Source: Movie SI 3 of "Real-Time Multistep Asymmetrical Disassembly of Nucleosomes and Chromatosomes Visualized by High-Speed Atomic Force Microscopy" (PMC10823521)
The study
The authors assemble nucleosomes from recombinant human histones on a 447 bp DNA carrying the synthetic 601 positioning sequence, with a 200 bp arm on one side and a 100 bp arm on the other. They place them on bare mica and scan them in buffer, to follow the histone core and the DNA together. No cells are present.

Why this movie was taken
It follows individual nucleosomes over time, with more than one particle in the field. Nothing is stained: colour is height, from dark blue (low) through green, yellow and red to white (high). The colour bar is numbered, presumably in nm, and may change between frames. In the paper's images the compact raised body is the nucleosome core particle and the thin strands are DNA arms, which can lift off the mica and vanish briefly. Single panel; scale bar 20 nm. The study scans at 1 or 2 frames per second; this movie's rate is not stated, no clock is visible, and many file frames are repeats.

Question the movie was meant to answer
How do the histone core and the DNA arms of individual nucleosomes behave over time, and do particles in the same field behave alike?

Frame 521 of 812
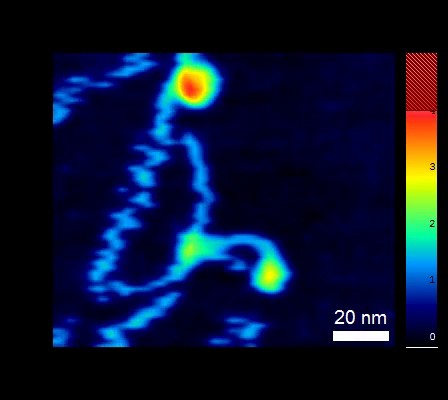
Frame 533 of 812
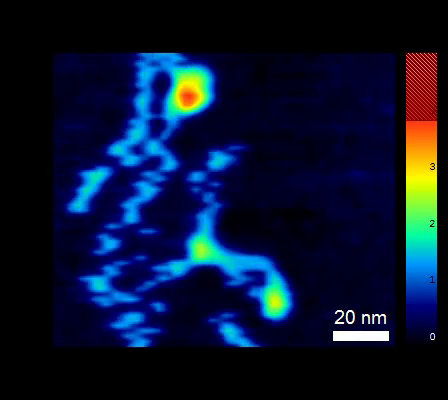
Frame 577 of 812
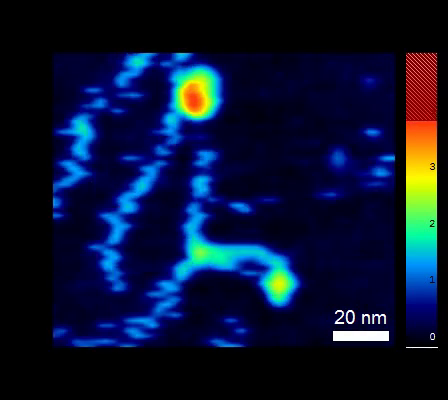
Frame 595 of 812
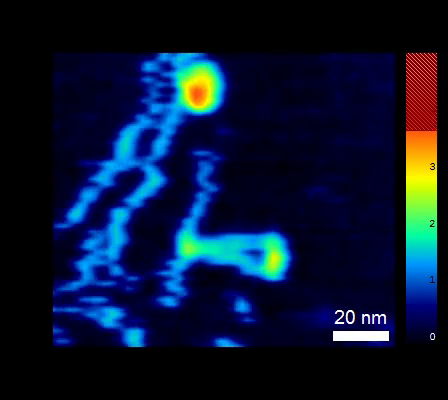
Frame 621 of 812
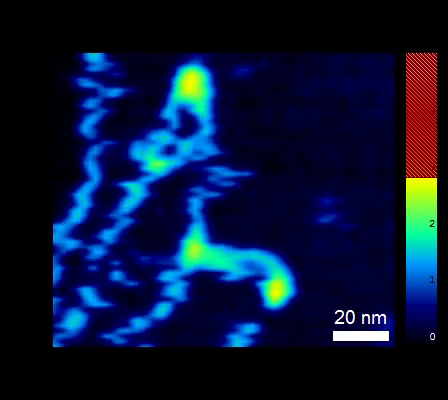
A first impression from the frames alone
Both nucleosomes may open through the same loop-and-neck intermediate, with a neck about 30 nm from a 2.7 nm remnant. Seen: the first particle keeps a 2.6-2.8 nm lobe about 30 nm from a 2.2-2.4 nm junction lobe, joined by two strands around a hole. At 621-624 the neighbour briefly has nearly the same layout: a 2.8 nm lobe, two strands around a hole, and a small ring with a 2.2 nm spot about 31 nm away. Only the neighbour then loses the ring and spreads into an open A shape. My notes treated these as two modes of opening. Inference: there may be one pathway, in which a central histone piece bends the DNA and a second contact pins the two arms together. Whether that neck survives would then decide between a tethered loop and open strands. Two strands of 30 nm exceed the roughly 50 nm normally wrapped, so the neck must lie in arm DNA or beyond the normal entry/exit sites. Against this, two particles give one coincidence, and the ring may be folded DNA.

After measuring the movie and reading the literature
A freed histone piece marks a DNA loop
As one nucleosome falls apart, a small piece, probably freed histone, sits for about 12 seconds where its two DNA arms meet and a loop closes; the neighbour looks similar in only one half-second image, so a shared opening step is not shown.

Two nucleosomes in one field come apart about ten seconds apart. The proposal was that both pass through one intermediate: a remnant at the tip of a DNA loop, with a second contact pinning the arms about 30 nm away. The tests it most needs, labelled histones, full loop contours and histone-free DNA, could not be made here, and the two that could be made went against it.

For the first particle the geometry is real. After it splits at frames 483-489, two lobes separate from about 18 to 29 nm in 2 s, then stay 31.3 +/- 1.4 nm apart in 24 of 24 scans, about 12 s at 2 fps. Both are taller than the DNA. A clear hole between two strands shows in only 6 of those 24.

For the neighbour the evidence is one scan. Its core drops from 3.9 to 2.9 nm at 609, a flat lobe appears beside it at 615, and at 621 a 2.1 nm spot lies 31.4 nm from the core with a ring and a hole. Frames 621-624 are copies of that scan. In the next six scans, none shows it. The agreement in distance compares a 12 s plateau with one moment, and the ring could be folded DNA.

Second test: other particles. A tall lobe persists at a loop neck in the hexasome and chromatosome movies, so in 3 of 7 particles followed. The distance is not constant: about 24 nm in the hexasome (scale estimated from the figure) and changing in the chromatosome. Loops with no obvious neck lobe appear in the H3-H4-only tetrasome and in Movie SI-2. At 665-671 the first particle's strands still meet at a 1.8 nm point away from the tall lobe, though a bridge joins the two. A histone contact at the neck may therefore be unnecessary; DNA adhesion helped by polyamines is possible, but untested.

The source paper covers most of this. It names the teardrop at 41.5 s in this particle, marks the junction as the ejected dimer gliding along DNA, and prints the neighbour's ring scan at 50.0 s unremarked. It calls the two particles different mechanisms, and nothing here overturns that. What is left is a measured plateau in one particle and a single-scan resemblance in its neighbour.

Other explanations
The probabilities below address different points, so they do not sum to one.
1. Shared, structurally defined loop-and-neck intermediate with a neck at 30 nm (about 8%). For: 31.3 and 31.4 nm. Against: 1 scan in the neighbour; about 24 nm in SI-4, and changing in SI-7.
2. Loop closed by DNA-DNA adhesion, with the lobe a passenger (about 40% as the cause of closure; compatible with the best explanation). Buffer has spermine and spermidine. For: loops with no obvious neck lobe in SI-2 and in the H3-H4-only tetrasome SI-5; at 665-671 the first particle's strands still converge at a 1.8 nm point about 26 nm from the tip, 15 nm or more from the tall junction lobe. Against: at 665 that lobe is still joined to this point by a bridge, and I did not measure the hole after 659; in SI-4 and SI-7 the neck is clearly taller when a lobe is there.
3. The neighbour's ring is folded or crossing DNA, its own or the invading strand (about 35%). For: single scan, spot about 0.3 nm above other DNA peaks, intruding DNA nearby that the authors cross out. Against: it follows directly on the volume loss and the lobe at 615.
4. Tip dragging or line-scan distortion as the main cause (about 10%). The 24-scan plateau is too steady for it; the single 621 scan cannot be cleared.

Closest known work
PMC10823521 (opened; the only paper opened): same movie, same loop, teardrop name and gliding dimer. It differs in presenting two mechanisms and giving no neck distance. Left as new: only the measured 31 nm plateau in one particle, and one scan of a lookalike in the neighbour. Leads not opened, known from search results only: PMC4117781 (transient structures as nucleosomal DNA unwinds), PMC7881002 (high-speed AFM of H2A.B nucleosomes, open form in which dimers may be detached; different histone), PMC6219519 (FRET of asymmetric dimer-tetramer opening). Whether any of them describes a loop with a neck was not checked.

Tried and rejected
Hole detection as a topology test: it finds the first particle's hole in only 6 of 24 scans, so its silence on the neighbour after 621 is weak alone; the images show open arms. Minimum-cost tracing gave one strand only (34.6 +/- 2.5 nm), not a full loop contour. SI-4 scale was inferred from the Fig 2A bar (about 5.85 px/nm), as no bar was found in the video; its distances carry that uncertainty. SI-7 is in pixels only, and automatic peak picking after frame 980 may switch lobes. My earlier wording that the dimer slides out was narrowed: mostly the tip moves.

